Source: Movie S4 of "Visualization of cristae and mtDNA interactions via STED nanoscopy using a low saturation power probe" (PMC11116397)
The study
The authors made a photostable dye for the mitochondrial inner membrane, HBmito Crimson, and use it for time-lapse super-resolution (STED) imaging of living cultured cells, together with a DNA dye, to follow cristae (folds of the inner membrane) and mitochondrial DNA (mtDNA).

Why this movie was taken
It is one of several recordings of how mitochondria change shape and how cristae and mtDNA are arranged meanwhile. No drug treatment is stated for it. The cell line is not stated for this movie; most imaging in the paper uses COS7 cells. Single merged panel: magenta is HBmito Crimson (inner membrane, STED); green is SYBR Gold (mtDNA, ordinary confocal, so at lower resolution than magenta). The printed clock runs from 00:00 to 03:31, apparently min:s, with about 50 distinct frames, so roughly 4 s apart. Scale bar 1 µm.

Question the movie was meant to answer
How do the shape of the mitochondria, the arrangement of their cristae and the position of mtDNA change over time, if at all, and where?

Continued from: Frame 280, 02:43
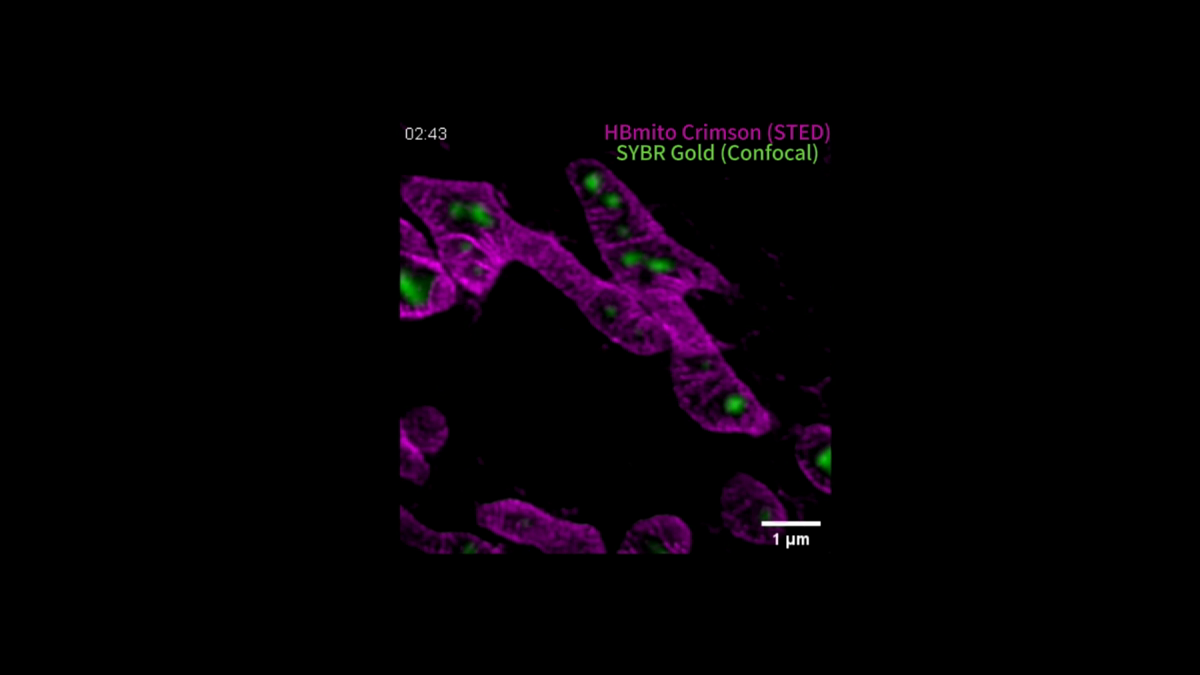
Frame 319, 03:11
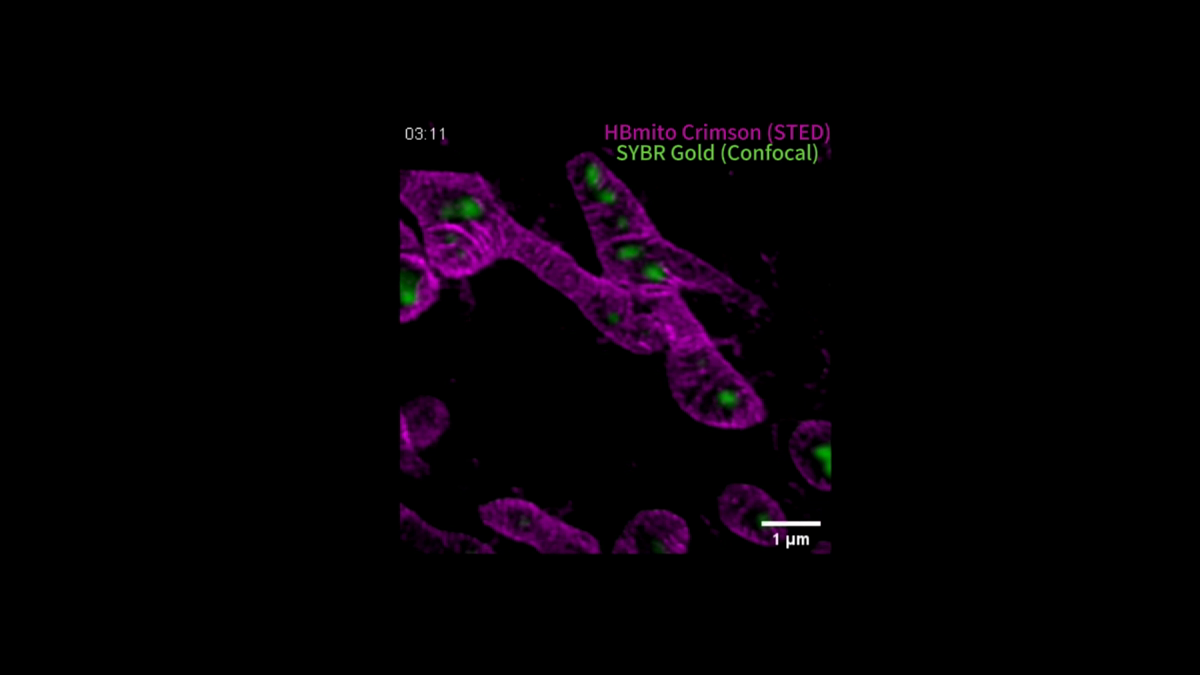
The long tubule's branch is now drawn out into a tubule, and its cristae become sparse. Its tip advances about 0.6 µm in 28 s, averaging 0.2 µm per 10 s, far slower than a freely running motor. It probably moves against membrane tension, or with a growing microtubule, which can pull membrane tubes in vitro at 1 to 3 µm per minute (PMC7090928). Membrane signal inside the branch falls from near the average to about half, leaving dark lumen between its walls; partly leaving focus could add to this.

The nucleoid pair at its base closes to about 0.4 µm, then spreads to about 0.55 µm and lies obliquely, still in its cristae-poor pocket. No mtDNA enters. The branch is about 0.5 µm wide near its base, so width alone should not exclude nucleoids; in COS-7 cells most pulled tubules thicker than 0.2 µm contain them (PMC7478960). They may be tethered at the branch point instead.

The far end loses its point by 02:52 and stays rounded, so that pull was brief.

The hook's short limb retracts about 0.3 µm and turns from pointed to rounded, its cristae gathering into nested arcs. The docked rod partly peels away, strengthening docking over fusion. One bend nucleoid dims beside its brighter partner, probably through focus.

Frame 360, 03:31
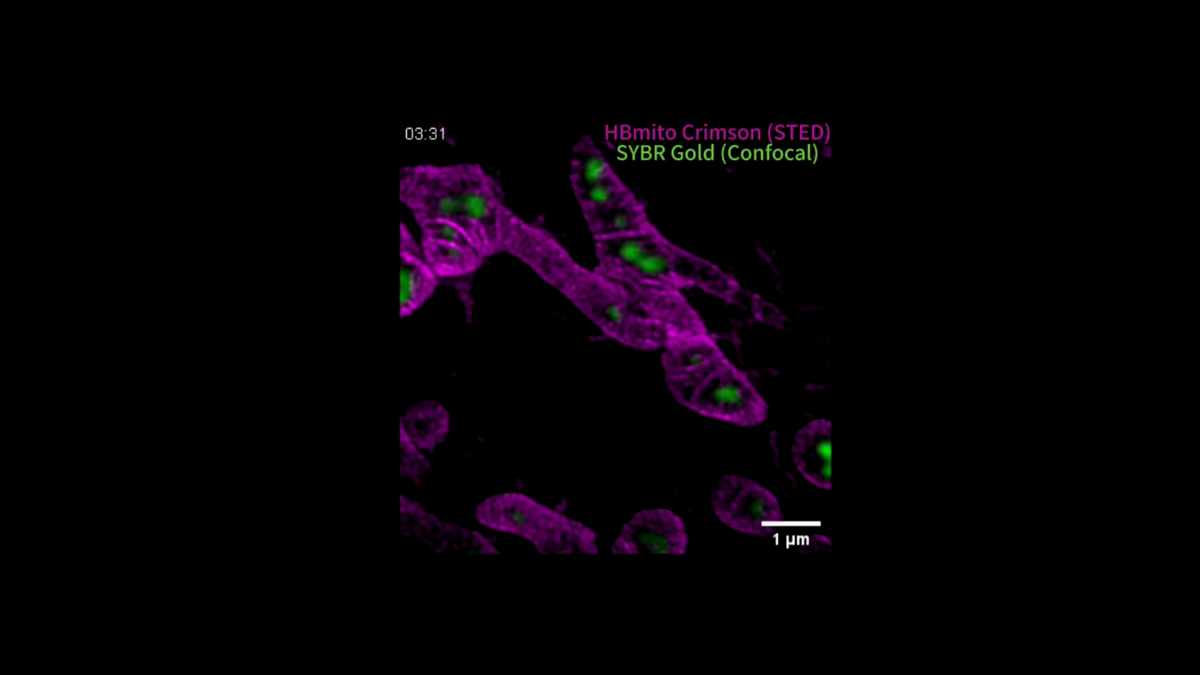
The long tubule's branch keeps being drawn out, and its free end now stretches too. The branch tip advances about 0.45 µm in 20 s, close to its earlier pace. Its interior stays dark between walls with only scattered membrane spots, so few cristae have followed; thinning or leaving focus may add to the patchiness near the tip. The free end extends about 0.3 µm and tapers, its nucleoids lagging. Probably membrane is pulled ahead of the matrix contents.

The pair at the branch base closes again, from about 0.55 to 0.4 µm, still at the branch point in its cristae-poor pocket. A sharp inner-membrane line spans the tube beside it, probably a crista seen edge-on; a true septum is unproven. At the far end, another line separates the bright nucleoid from a faint one.

The short limb keeps its nested arcs around two weak mtDNA spots, and the DNA-free thread hanging from its tip lengthens again by 03:21, after shortening. At the crossing, a curved edge supports overlap.

Over the recording, a new branch point forms without fission or fusion being proven: cristae clear locally, two nucleoids remain there, and elsewhere nucleoids mostly keep their order.

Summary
A mitochondrion here grows a new branch point by extension rather than by fusion. Around it, tubes behave as deformable structures that are pulled, slackened and compressed, probably by the cytoskeleton, while mtDNA mostly rides along between cristae. By 00:28 the hooked mitochondrion's thin limb has withdrawn into a blunt lobe overlapping the long tubule. Around 00:47 its short limb docks against a neighbouring rod without visible matrix mixing; by 03:11 the two have partly peeled apart.

At 01:07 the long tubule's flank bulges beside a nucleoid, and by 01:16 it is drawn into a spike. In the same step the cristae between two nucleoids at its base thin out, and their pockets join into one. The spike pauses as a shoulder, then lengthens from about 02:33 to 03:31 into a branch poor in cristae and without visible mtDNA. Meanwhile the far end retreats and thickens, and the hook's short limb shortens, its cristae changing from stripes at 01:26 to nested arcs by 03:11. The long tubule keeps about seven nucleoids in the same order. No fission or fusion is proven.

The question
The movie answers it largely. Shape changes mainly at free ends, the new branch and the hook's short limb (compare 00:00, 00:28, 01:26 and 03:31). Cristae stay mostly transverse along straighter tubes, arch where the short limb shortens, and clear at the new branch point: membrane signal between its two nucleoids falls from about 0.8 of the average at 01:07 to 0.3 at 01:26, and the pocket grows from about 0.25 to 0.4 µm². A similar pocket opens between the bend's two nucleoids by 00:47. mtDNA stays at the branch point: the pair closes from about 0.8 to 0.4 µm and swings round, without changing order or entering the branch. The movie does not settle whether cristae loss frees the mtDNA or mtDNA and pulling displace the cristae, since both occur within one 10 s step. Single-plane imaging, focus changes and confocal mtDNA leave apparent partitions and nucleoid mergers uncertain.

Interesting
The branch grows without mtDNA while two nucleoids wait at its base. A narrow neck or packed cristae seem poor explanations: the branch is about 0.5 µm wide near its base and sparse in cristae. In COS-7 cells, 57% of nucleoids near such sites moved into the tubule, and Mic60 linked nucleoids to the motor receptor Miro1 (PMC7478960). Here the nucleoids may lack that link or be tethered at the branch point. The absence of mtDNA is fairly secure, the cause is not. Volumetric imaging with a TFAM label, with and without Mic60 depletion, could test this.

The short limb's cristae become nested arcs around weak mtDNA spots. They may be cristae bent as the limb is compressed, but true septa or overlapping membranes remain possible. I am moderately confident in bending. Correlative electron tomography, plus photobleaching of a matrix protein to test continuity, would separate these.

Several mitochondria become shorter and rounder: a small rod goes from about 1.5 to 0.9 µm long, and the long tubule's far limb widens from about 0.7 to 1.1 µm. Inner-membrane signal falls by about 30% and single sharp cross-membranes stand out. Light stress may contribute. In a longer recording from the same study (Movie S8, 8 to 16 min on its clock), mitochondria swell and lose most cristae, leaving lone cross-membranes, and another inner-membrane dye caused swelling after about 10 STED frames (PMC9907107). The sudden clearing at the branch point is too local to be only that, but bleaching, tilt and normal motility are not excluded. Varying STED dose, omitting SYBR Gold and monitoring membrane potential would test it.

